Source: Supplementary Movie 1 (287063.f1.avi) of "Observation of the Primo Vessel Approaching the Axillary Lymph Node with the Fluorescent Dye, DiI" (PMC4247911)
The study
The authors inject the fluorescent dye DiI into an inguinal lymph node of anaesthetised 6-week-old male Sprague-Dawley rats, wait about two hours for lymph flow to wash out free dye, then open the skin and examine the lymph duct that runs towards the axillary node. They are looking for the "primo vessel", a thread-like structure they propose lies inside lymph ducts.

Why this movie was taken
To record the dyed duct under a fluorescence tissue microscope (MVX10; excitation 530-555 nm, emission 570-625 nm). Single greyscale panel; white is DiI fluorescence. The authors identify the thin white line as the primo vessel, the milky white line around it as the lymph duct, and the thick dark line to the right as the epigastric blood vessel. Other bright spots are not identified. The scale bar reads 500, apparently µm. Frame interval and duration are not stated; filming in the living rat is likely from the methods but not stated for this file.

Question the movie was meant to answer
What does the DiI-labelled line in the skin lymph duct look like in place, and how does it behave over time?

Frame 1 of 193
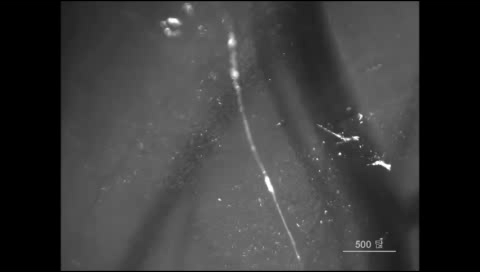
The inguinal lymph node drains through a collecting lymph duct in the skin toward the axillary node. In collecting ducts generally, one-way valves divide the tube into segments, and muscle in the wall squeezes lymph from one segment to the next. DiI dissolves in lipid membranes, so after the two-hour washout it should remain mainly in cells, membrane debris or lipid-rich material rather than in flowing lymph. The movie tests whether the labelled strand stays put, shifts with duct contractions or is carried along by lymph.

At the start, DiI marks a nearly continuous, gently curving strand more than 2 mm long and at most a few tens of micrometres wide. The label is uneven: two swellings sit near one end, and a brighter spindle about 150 µm long lies farther along, so dye or labelled cells are concentrated there. The authors call the strand a primo vessel; a fibrin or cell thread, or dye held at the duct wall and valves, could look similar. The duct wall itself is barely distinguishable here. Alongside, the epigastric vessel is dark, probably because haemoglobin absorbs the green excitation. Scattered specks may be spilled dye or labelled cells. One frame cannot show flow or pumping.

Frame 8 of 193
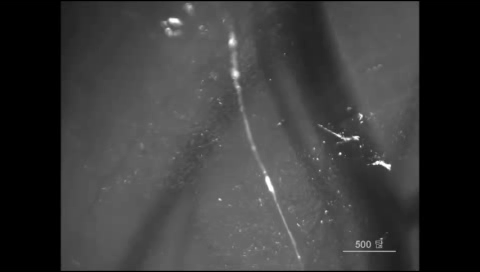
The labelled strand stays in place over these frames: the two swellings, the brighter spindle and the thin stretches between them keep their spacing, shape and relative brightness. The strand and the specks outside it shift together by only a few micrometres, which fits slight movement of the whole tissue, perhaps from breathing, rather than anything sliding inside the duct.

No swelling travels along the strand, and no stretch of it narrows or bulges, so there is no sign here of a duct contraction or of lymph carrying labelled material. The DiI therefore behaves as if held in something anchored or at rest, but a structure attached inside the duct, a stationary clot-like thread and dye retained in the wall would all look this steady. The interval may also be too short: collecting ducts in rats generally contract every few seconds, and the frame interval is unknown.

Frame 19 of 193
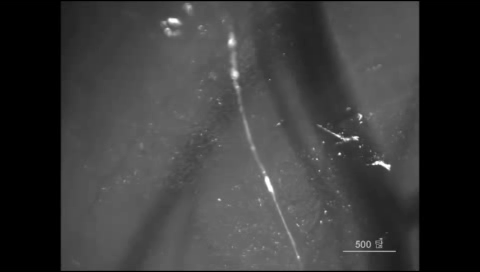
The duct still shows no pumping and its DiI-labelled strand no transport: the two swellings, the spindle and the fainter beads between them keep their order, spacing and brightness. The strand flickers sideways by less than 10 µm, and specks outside it move the same way at the same moments, then come back. There is no net drift, so slow settling of the opened skin is unlikely; slight breathing movement or recording jitter could each produce it.

The fine beads are informative because labelled cells or debris suspended in moving lymph should change position relative to the swellings, and none does. This adds to the case that the visible label is held in place, but does not show what holds it. Unlabelled lymph could still be passing unseen, and without a frame interval a quiet pause between contractions remains possible.

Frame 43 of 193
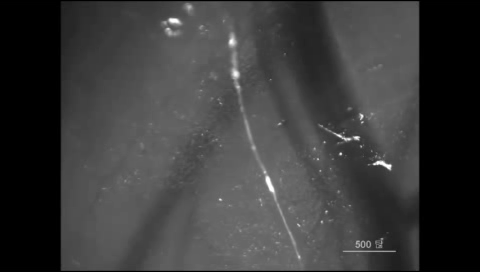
The duct again shows no pumping, and its DiI-labelled strand remains held in place. The two swellings, the bright spindle and the thin stretch beyond it keep their spacing and brightness, and no labelled cell or fragment leaves or joins the strand. The spindle neither lengthens nor spreads into the thinner strand, so its dye is not visibly being washed downstream or redistributed, as expected of a lipid-bound dye in stationary material.

The only displacement is a sideways shift of 5–10 µm that appears abruptly in the last image of this stretch. The strand and the specks on both sides of it share it almost equally, so it is not a movement of the duct; a breath could do it, and so could jitter in the recording. The longer quiet period slightly weakens the idea of a brief pause between contractions, but anaesthesia, exposure or low lymph filling could also suppress pumping, and the interval in seconds remains unknown.

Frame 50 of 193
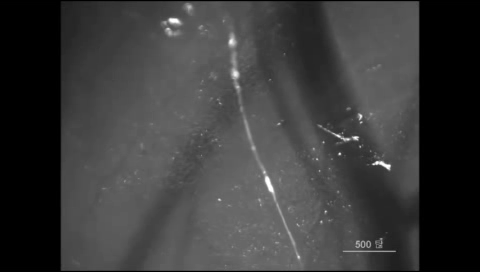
The duct still does not pump, and its DiI-labelled strand remains fixed: the swellings, beads and spindle keep their order, shape and brightness, with no label passing between them.

The abrupt sideways shift seen at the last note is undone within two or three frames. Specks on both sides of the lower strand return by about 7–10 µm, the spindle by about 6 µm, and the two swellings and the tissue beside them by only about 0–5 µm. The size of the movement therefore changes along the duct, not across it, and the strand moves about as much as its immediate surroundings. Gentle deformation of the skin with breathing could do this, but a movement this brief, small and purely sideways may also be recording jitter. No rhythmic widening of the epigastric vessel is visible.

The strand follows its surroundings, as coupled material would, but motion this small cannot tell a thread lying in the lumen from dye retained in the duct wall.

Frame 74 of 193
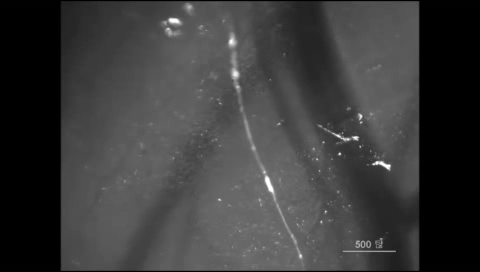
The DiI-labelled strand now moves on its own for the first time. Beyond the spindle, its far end swings roughly 20 µm toward the epigastric vessel, and its terminal bead also lies slightly nearer the spindle, so this formerly almost straight stretch bends gently. The shift appears late, mostly in the last few frames. The spindle, the two swellings and the specks beside the moving stretch hardly shift, so general breathing movement or settling of the skin is a poor explanation.

This qualifies my earlier view that the strand moves only with its surroundings: the far stretch has some freedom. A flexible thread in the lumen, nudged by lymph or a local duct contraction, could do this, but so could the duct itself shifting or bending in loose tissue. The wall is too faint to separate these, and no narrowing is visible. Label is not carried off: the bead remains attached and the spindle keeps its shape. One displacement does not yet establish rhythmic pumping.

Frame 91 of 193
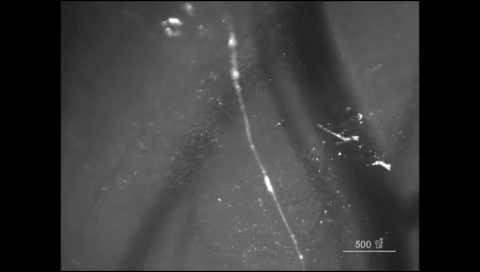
The far stretch of the labelled strand first swings farther and then eases back. By about frame 82 the stretch beyond the spindle is tilted as a nearly straight arm, with its tip roughly 35 µm from the starting line toward the epigastric vessel; by frame 90 the tip has returned to about 20–25 µm. The spindle acts as a hinge while neighbouring specks hardly move, so this is not drift of the skin.

A different movement starts in the very last image. The mid-strand bead and a fainter bead above it move about 10–20 µm lengthwise toward the swellings, the spindle only about 5 µm, while both swellings stay still. The stretch just below the lower swelling is therefore compressed, and it buckles into a slight S: about 10 µm toward the vessel above, 5–8 µm away from it below. Displacement that fades toward the far end suggests shortening or drag acting close to the lower swelling rather than a push from the far end. Local contraction of the duct or lymph pulling on a thread could do this. No wall narrowing is visible and no label travels along the strand, so pumping remains unproven.

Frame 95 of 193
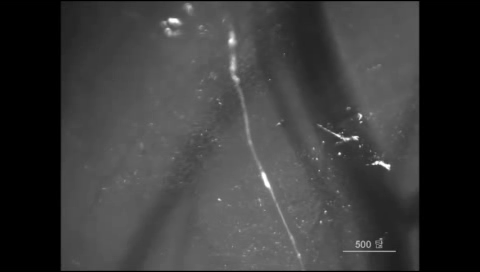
The strand now slides lengthwise toward the first swelling, the clearest motion so far. In four frames the lower swelling and the bead beside it move roughly 70 µm, the spindle and mid-strand bead about 50 µm, and the terminal bead only about 25 µm. The first swelling shifts by only about 10 µm and the neighbouring specks by less than 5 µm, so this is not drift of the skin.

The compression that began below the lower swelling passes into the stretch between the swellings: label crowds there, the lower swelling loses its compact form and a small kink appears. Below it the strand is stretched, because each bead moves less than the one above. A strand pushed from its far end would crowd there instead, so it is probably pulled from near the held end. Lengthwise shortening of the duct at that place would do this; rat tail ducts lie under lengthwise tension and have some longitudinal muscle (PMC7125298). A thread in the lumen, held near the first swelling and dragged by a lymph pulse acting mainly there, could look the same. Dye in a stationary wall is now unlikely, but the duct outline is too faint to show a contraction.

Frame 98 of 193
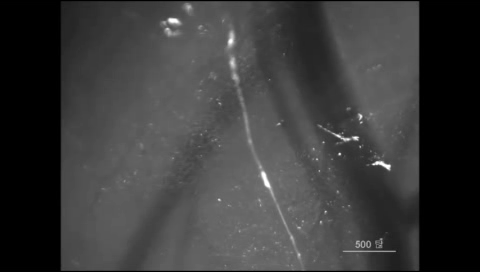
The lengthwise slide has stopped and the labelled strand is holding its new position rather than springing back: the spindle, mid-strand bead and terminal bead have hardly moved, and the neighbouring specks are steady too. Only the crowded end still changes. The kink below the lower swelling largely straightens, the swelling becomes more compact, and the fainter gap between it and the first swelling is clearer. The sideways shifts there are only about 10 µm, and the first swelling is slightly reshaped but stays in place.

The slack created by the slide is probably being taken up locally, as a flexible thread would settle after being pushed toward a held point. A contracted duct segment that has not yet relaxed could also hold the strand here, and its small realignment would straighten a kink in wall-bound dye. The absence of recoil shows that this is not a simple rapid twitch-and-return within these few frames, but does not reveal whether flow or muscle is responsible.

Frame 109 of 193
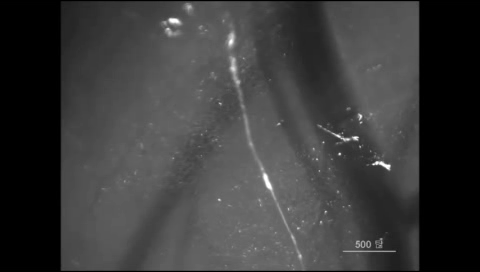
The labelled strand holds until about frame 101, creeps back slightly, then slides back clearly in the last two frames. Over the interval the bead below the lower swelling moves roughly 30–35 µm away from the first swelling, the mid-strand bead and spindle about 20–30 µm, and the terminal bead about 15 µm, while specks farther off stay in place. The return has the same gradient as the outward slide, largest near the held end, but is slower and only partly complete.

During the hold the held end itself deforms. The first swelling tilts, broadens and puts out a short tail into the gap, then largely regains its form. The tissue beside the strand changes with it: a faint spot next to the crowded label appears at about frame 99, peaks near 103 and has mostly faded by 109, and the granular tissue beside the gap becomes sharper. The disturbance is therefore probably not confined to a thread in the lumen; the duct wall or the tissue around it may be wrinkling or lifting, though a small focus change could contribute. A duct segment shortening and then relaxing would fit, as would an elastic thread recoiling in a deforming duct. One cycle cannot establish rhythmic pumping.

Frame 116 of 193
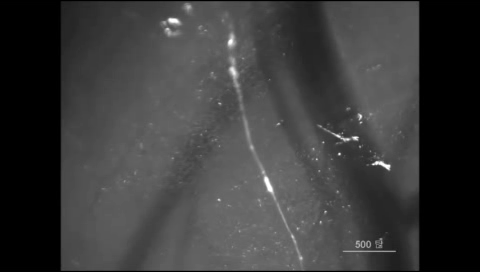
The labelled strand continues its return. The mid-strand bead and spindle move about 30 µm farther from the first swelling, the lower swelling about as much, and the terminal bead roughly 20 µm, while neighbouring specks stay still. The spindle is now back at the place it held before the slide; the lower swelling is still about 20 µm short of its own. The movement is slower in the second half of the interval but has not stopped, at roughly 3 µm per frame for the spindle. Between the swellings the crowded label separates: the lower swelling regains a more compact form and the fainter gap reopens. The core of the first swelling also shifts slightly the same way, so this held end has some give.

Return in order, slowing as it goes, would fit the duct relaxing after shortening or a tethered thread recoiling as lymph pressure falls. The spindle arrives at its old place still moving, however, so a passive spring-back alone is not established. Label keeping its order argues against free debris, but does not identify a primo vessel. The duct wall remains too faint to show relaxation, and a second cycle is needed to support rhythmic pumping.

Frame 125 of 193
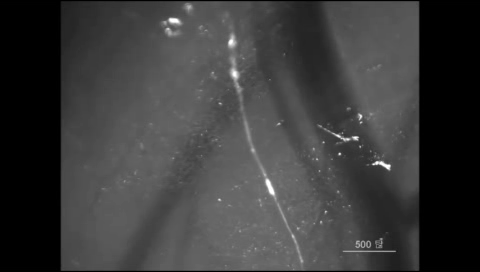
The labelled strand keeps creeping and now goes past its old position. The mid-strand bead and spindle move roughly another 30 µm away from the first swelling, gradually over the whole interval and more slowly per frame than before. The spindle now lies about 25 µm, and the mid-strand bead about 20 µm, beyond where they sat at the start of the movie. The lower swelling follows by about 25 µm, only just reaching its old place, and becomes rounder and more compact. The first swelling moves only a few micrometres and neighbouring specks stay almost still.

The terminal bead now moves about 20–25 µm, nearly as far as the spindle, so the far stretch travels largely as a unit while most of the lengthening lies nearer the held end. A spring returning to its former rest length would slow to a stop at the old position, so simple recoil no longer explains the motion. A duct segment that was already partly shortened at the start and is now relaxing and refilling could do this, and so could lymph drag carrying a tethered thread past its former rest. No second slide has begun, so rhythmic pumping remains unproven.

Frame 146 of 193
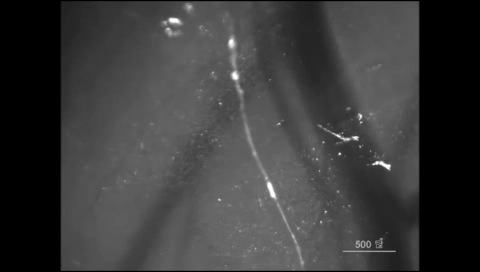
The labelled strand keeps creeping away from the first swelling, but at roughly half its earlier pace per frame and slowing further. The mid-strand bead and spindle move about 35 µm, the lower swelling about 15 µm and the terminal bead about 20 µm, while the first swelling and the specks outside the strand stay nearly still. The strand therefore lengthens above the mid-strand bead and shortens slightly beyond the spindle, so the far stretch is no longer moving as a unit, as I described in my last note.

The summed return of the spindle now looks about twice its estimated slide. Even allowing for accumulated error, simple recoil to the earlier position is a weaker explanation. The duct may have been partly shortened before the slide and now be relaxing and refilling, or slow lymph drag may be drawing a tethered thread along. The faint wall cannot separate these. No second slide appears, so rhythmic pumping remains unproven.

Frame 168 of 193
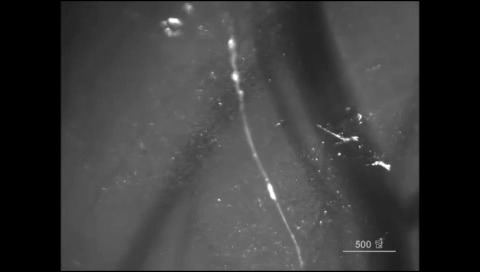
The labelled strand has almost come to rest. The lower swelling, mid-strand bead and spindle drift only about 10–15 µm farther from the first swelling, roughly a third of their earlier pace per frame, while the neighbouring specks barely move. The recovery has thus slowed step by step since the fast slide, as expected when stretchy tissue relaxes toward equilibrium: probably a duct segment lengthening again or a tethered thread settling. Lymph drag could also explain it, but only if flow faded in the same gradual way.

The bead just below the lower swelling becomes more compact and distinct by mid-interval and stays so, and a small bead next to the spindle also looks clearer. Label may be gathering or unfolding there as slack settles, but a slight rotation or change in focus is an equal alternative, since no label visibly travels in. No second slide has begun, so the movie still shows one displacement and slow recovery, not rhythmic pumping.

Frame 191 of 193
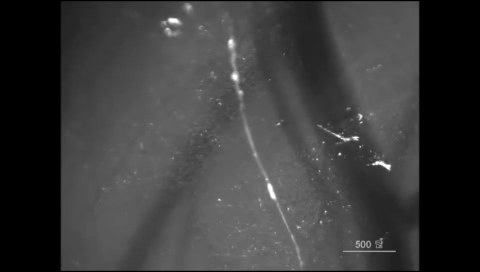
The labelled strand has come to rest: both swellings, the beads and the spindle hold their places to within about 5 µm, no more than the neighbouring specks shift. The slow creep seen up to the last note has therefore ended, completing a course of fast slide, brief hold and slowing recovery. That fits stretchy tissue reaching equilibrium, whether a duct segment that has finished relaxing or a tethered thread whose tension now balances. Slow lymph drag is possible only if flow has faded or is balanced by the tether.

No second slide starts as the movie nears its end, so rhythmic pumping is not shown; a single spontaneous contraction, a lymph pulse or an outside disturbance of the exposed skin could each have caused the displacement. The label has kept its order and was never visibly washed away, which argues against free debris. Because the duct wall stays too faint to follow, the movement alone cannot tell a primo vessel from a clot-like thread or dye in a moving wall.

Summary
A collecting lymph duct drains the inguinal node toward the axillary node. In such ducts generally, wall muscle and one-way valves move lymph. DiI binds lipid, so after washout it should mark membranes or debris, here a beaded strand over 2 mm long and about 30–40 µm wide. Through frame 50 only a brief sideways jitter under 10 µm is seen, shared with the tissue. Just before frame 74 the far end swings toward the epigastric vessel, reaching about 35 µm by frame 82 before easing back. At frame 91 a lengthwise slide toward the first swelling begins just below the lower swelling; by frame 95 the spindle has moved about 50 µm and label crowds between the two swellings. During a short hold the first swelling tilts and tissue beside the strand changes. The strand returns from about frame 101, clearly by 109, passes its starting position by frame 125 and rests by frame 168–191 with the spindle about 70 µm beyond its start. So this is not simple recoil. Duct shortening then relaxation, or lymph tugging a tethered thread, remain possible. Frame intervals are unknown, so no durations can be given.

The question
Partly answered. Appearance is clear: frames 1 and 50 show a thin, unevenly labelled, continuous strand with two swellings and a bright spindle. Behaviour is also visible: quiet to frame 50, a far-end swing at 74, a slide from 91 to 95, and past its start in 125 and 191. It keeps its order and continuity, and no label is visibly washed away, which argues against loose debris. Identity is not answered. Primo researchers report a mobile thread in this same skin duct (PMC4791497), with threads about 48 µm and ducts about 370 µm wide (PMC3673341), but here the duct wall is too faint to place the strand inside a lumen. A primo vessel, a fibrin or cell thread, and dye in a moving wall all remain possible. One displacement does not show rhythmic pumping.

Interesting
First, the strand settles in a new place: the spindle lies about 70 µm past its start, while the first swelling moved at most about 15 µm. The duct may have been partly contracted at first, or lymph flow may hold the thread under tension. The shift is fairly certain, its cause is not. Timed imaging with a labelled wall, with and without a contraction blocker, would test this.

Second, the slide seems to be pulled from near the held end: it starts beside the lower swelling, crowds label between the swellings and stretches the strand beyond. The final lengthening is also mostly close by, with about 40 µm between the lower swelling and the mid-strand bead and 15–30 µm between the swellings. This could be a contracting segment or a valve region. Confidence is moderate for the place and low for the cause. Valve and muscle staining could decide.

Third, tissue beside the strand changes in frames 98–109: a faint spot appears and fades and the granular tissue sharpens. This may be the duct wall wrinkling, or a small focus change; which is a guess. Recording duct diameter, breathing and focus stacks together, over repeated cycles, would test it.

